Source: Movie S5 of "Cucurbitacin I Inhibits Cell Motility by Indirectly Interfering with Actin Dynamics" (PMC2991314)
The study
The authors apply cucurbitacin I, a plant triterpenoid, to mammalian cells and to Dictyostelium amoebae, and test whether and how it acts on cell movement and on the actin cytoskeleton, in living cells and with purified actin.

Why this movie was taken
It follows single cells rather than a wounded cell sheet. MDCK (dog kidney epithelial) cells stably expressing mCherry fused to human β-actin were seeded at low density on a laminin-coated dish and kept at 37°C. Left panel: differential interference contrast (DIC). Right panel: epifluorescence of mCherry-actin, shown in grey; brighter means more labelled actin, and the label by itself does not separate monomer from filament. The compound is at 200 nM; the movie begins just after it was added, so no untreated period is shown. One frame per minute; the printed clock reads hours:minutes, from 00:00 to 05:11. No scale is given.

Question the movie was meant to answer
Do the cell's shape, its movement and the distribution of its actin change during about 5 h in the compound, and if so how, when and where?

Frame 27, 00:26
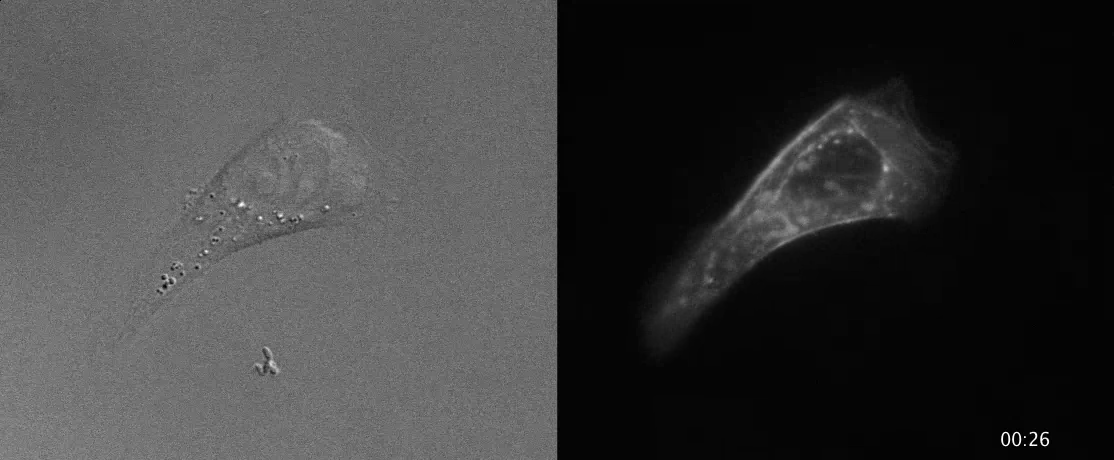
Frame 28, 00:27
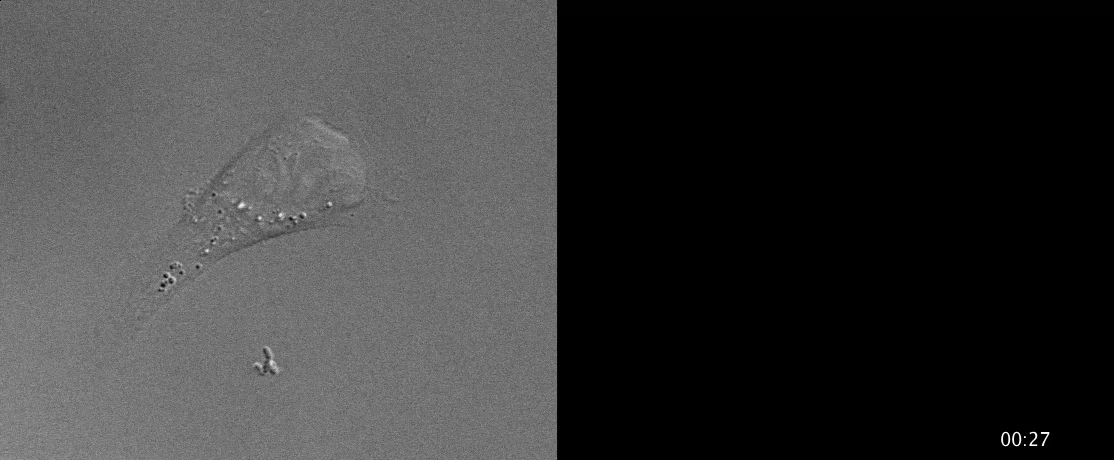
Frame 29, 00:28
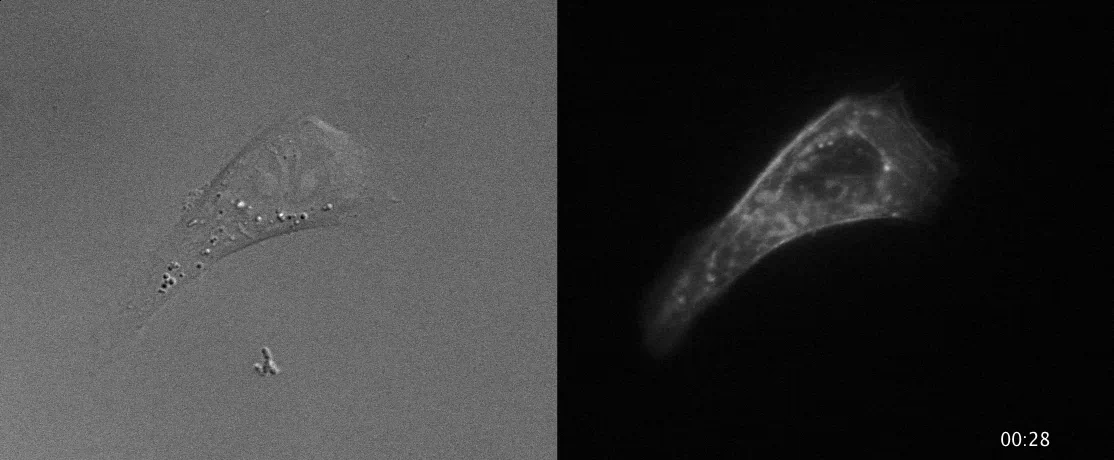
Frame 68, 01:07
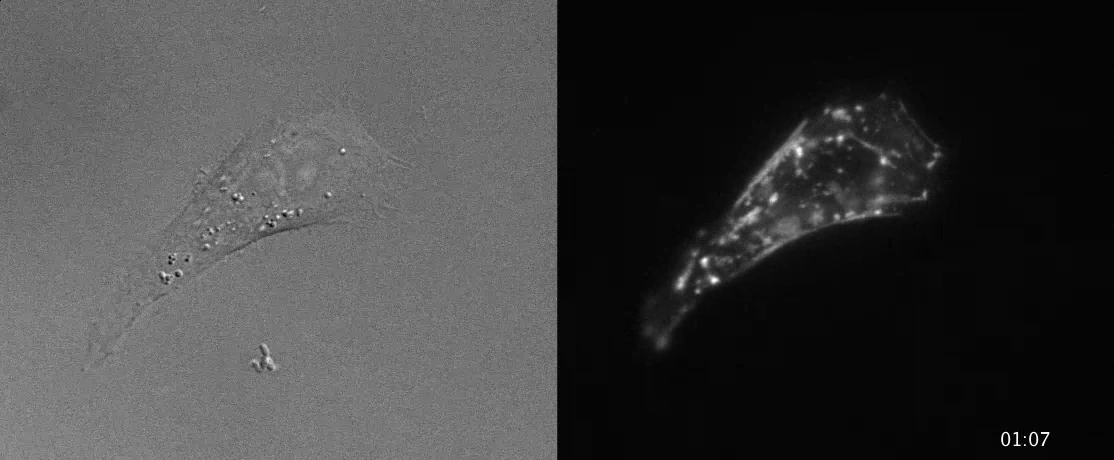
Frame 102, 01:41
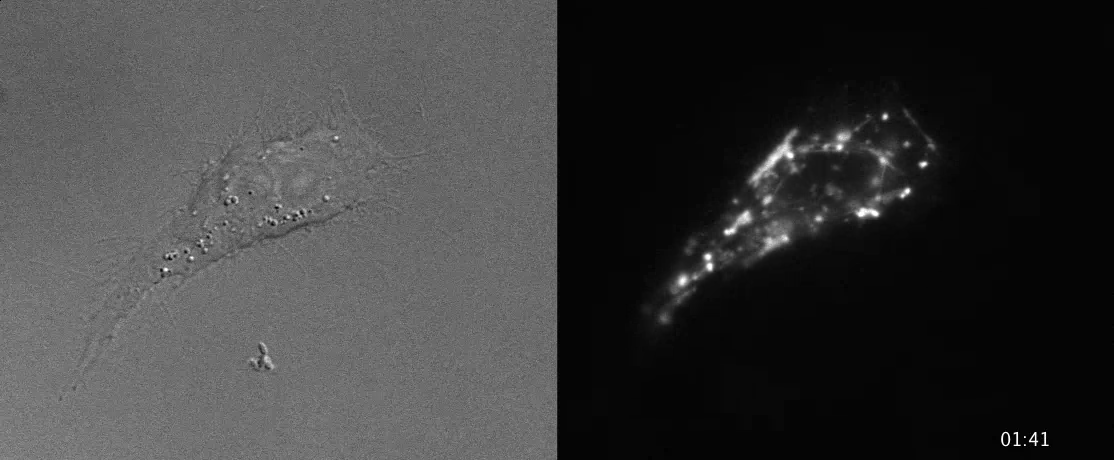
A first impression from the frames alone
The earliest focus stays small; the largest clump comes from a cable that collapsed late. The bright focus on the nuclear arc is among the first to appear (about 00:26). It can be followed in nearly the same place to about 03:24, becoming hazy with the later focus changes, and it stays modest in size. The largest clump instead descends from the long cable on the flank opposite the concave side: cable at 01:07, blunt bar by 01:19, compact lump by 02:43, rounded clump by 03:16. Final clump size therefore seems set by how much tension-bearing bundle a site inherits, not by when the site nucleated. This suggests two routes to the same-looking 'aggregate': local condensation of the network, and contraction of a whole stress-fibre-like bundle that has lost an anchor. Scoring clumps only at a late fixed time point would mix the two.

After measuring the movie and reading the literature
A side cable shrinks into one big clump
In one drug-treated cell, two of two side cables of actin came free and shortened by roughly half into compact clumps, one of them the largest for about an hour and a half, but both also took in foci that had formed early, so clump size is not shown to depend on origin rather than age.

The first reader proposed that in this cucurbitacin-treated MDCK cell the earliest actin focus stays small while the largest clump comes from a cable that collapsed late, so inherited bundle rather than age sets size. The tests that would settle this (myosin co-label, blebbistatin or ROCK inhibition, unsaturated data, many cells) cannot be run on this material. The one available, age against size over 23 detections, was inconclusive (rho -0.21, p 0.33), with unreliable onset times.

What is seen is the descent of two clumps from cables, 2 of 2 in one cell. The convex-flank cable becomes free at the front and then at the rear around 00:56-01:15. It shortens from 84 to 33 px between frames 80 and 164, straight, both ends moving inward, and rounds by frame 197. The concave cable breaks at frames 73-76 and shortens by about half by frames 114-134. Above-threshold label in the flank bar stays near 100 k through frame 155, so packing of existing actin is the main route. Against strict conservation, label rose before shortening, a wider box gained 31%, and clipped pixels hide late gains.

The proposed contrast is weaker. The arc focus more than doubles and is mid-ranked at frame 200. Another arc focus, present by frame 26, is swallowed by the flank clump, adding about a tenth, and the concave cable carries early foci too. At frame 197 the flank clump is about twice the next in area, but the concave clump is no larger than clumps of other origin. A perinuclear rear mass overtakes the flank clump at about 04:10-04:35, in a defocused period. In Movie S1 one corner clump was both early and largest nearby; no clump there could be traced from a cable. S3 and S6 carry no actin label.

So shortening and fusion are both seen, and the rule that origin beats age is not established. Tension and myosin are inferred only.

The source paper already says stress-fibre-like structures 'seem to condense into aggregates', and Fig 6A shows this cell's cable, bar and lump without comment. A related paper describes actin 'continuously constricted and clustered' under cucurbitacin IIa, and a title seen only in a reference list reports actin/phospho-myosin II co-aggregates through RhoA/ROCK for this compound. What is left as new is a measurement in one cell. Fig 6A's hour labels do not match the movie clock by eye, so absolute rates are provisional.

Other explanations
1. The clump grows mainly by adding foci. For: an early focus is absorbed; wider-box label rises 31% and bar label rises before shortening; the front-dorsal clump does grow by fusion. Against: the absorbed focus is about 9% of the bar; above-110 label is flat while length falls 61%. 0.1 as main route of the flank clump; as a contributor, seen.
2. Size scales with age. For: sign of rho, S1 corner clump, early foci inside both cable clumps. Against: arc focus is old and mid-ranked. Undecided.
3. Passive crumpling as the cell retracts. For: the cell narrows in the same period. Against: the bar stays straight, and most shortening precedes the marked rounding after about 03:30. 0.2.
4. End-on depolymerisation. Against: label would fall. 0.05.
5. Foreshortening or defocus. Against: shortening falls in the interval before the focus change near frame 217. 0.03. Defocus does affect late ranking.
6. Display saturation inflates late sizes: true, but does not explain length.

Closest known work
Nearest opened: PMC2991314 (source): fibres condense into aggregates, with this cell in Fig 6A. Left as new: only the measured shortening with both ends converging, the approximate label balance, and the absorption of early foci, in one cell.
PMC3048206 (opened at matched passages): EGFP-actin time-lapse in NIH3T3 under cucurbitacin IIa; F-actin 'continuously constricted and clustered at the different sites'; altered RhoA phosphorylation. Same: constriction into clusters. Differs: compound, cell, no cable tracking.
PMC5452965 (opened at matched passages): cucurbitacins B, E, I give granules that tend to gather into one by 24 h. It cites Sari-Hassoun et al. 2016, 'Cucurbitacin I elicits the formation of actin/phospho-myosin II co-aggregates by stimulation of the RhoA/ROCK pathway and inhibition of LIM-kinase' (title only; searched for in a check, not found, not opened).
PMC3972149 (opened, no passage matched; abstract only): cucurbitacin B aggregates with VASP, then cofilin-actin rods.
PMC4678118 and PMC4559901 (abstracts only): ADF/cofilin loss gives contractile stress fibres; cut stress fibres retract depending on myosin II.

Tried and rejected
Backward linking of clumps to give age: the flank clump is split into three of the 23 detections, links jump at fusions, and the detector fires on fibre texture already at frames 16-20, so onset times are unreliable. Phase correlation on DIC debris failed and was replaced by template matching. Threshold 150 picks up the arc focus before frame 80, so 110 was used for length; both are reported for label. Integrated label after frame 217 was not used because of defocus and saturation. Exponential fit to shortening gave a non-physical asymptote. A check returned nothing and was redone as 37. My earlier statements that the concave clump ranks second or equal second, that the flank clump is largest until about 04:20, and that shortening was '60% or more over about 1.5 h' for both cables were too strong and are corrected here.

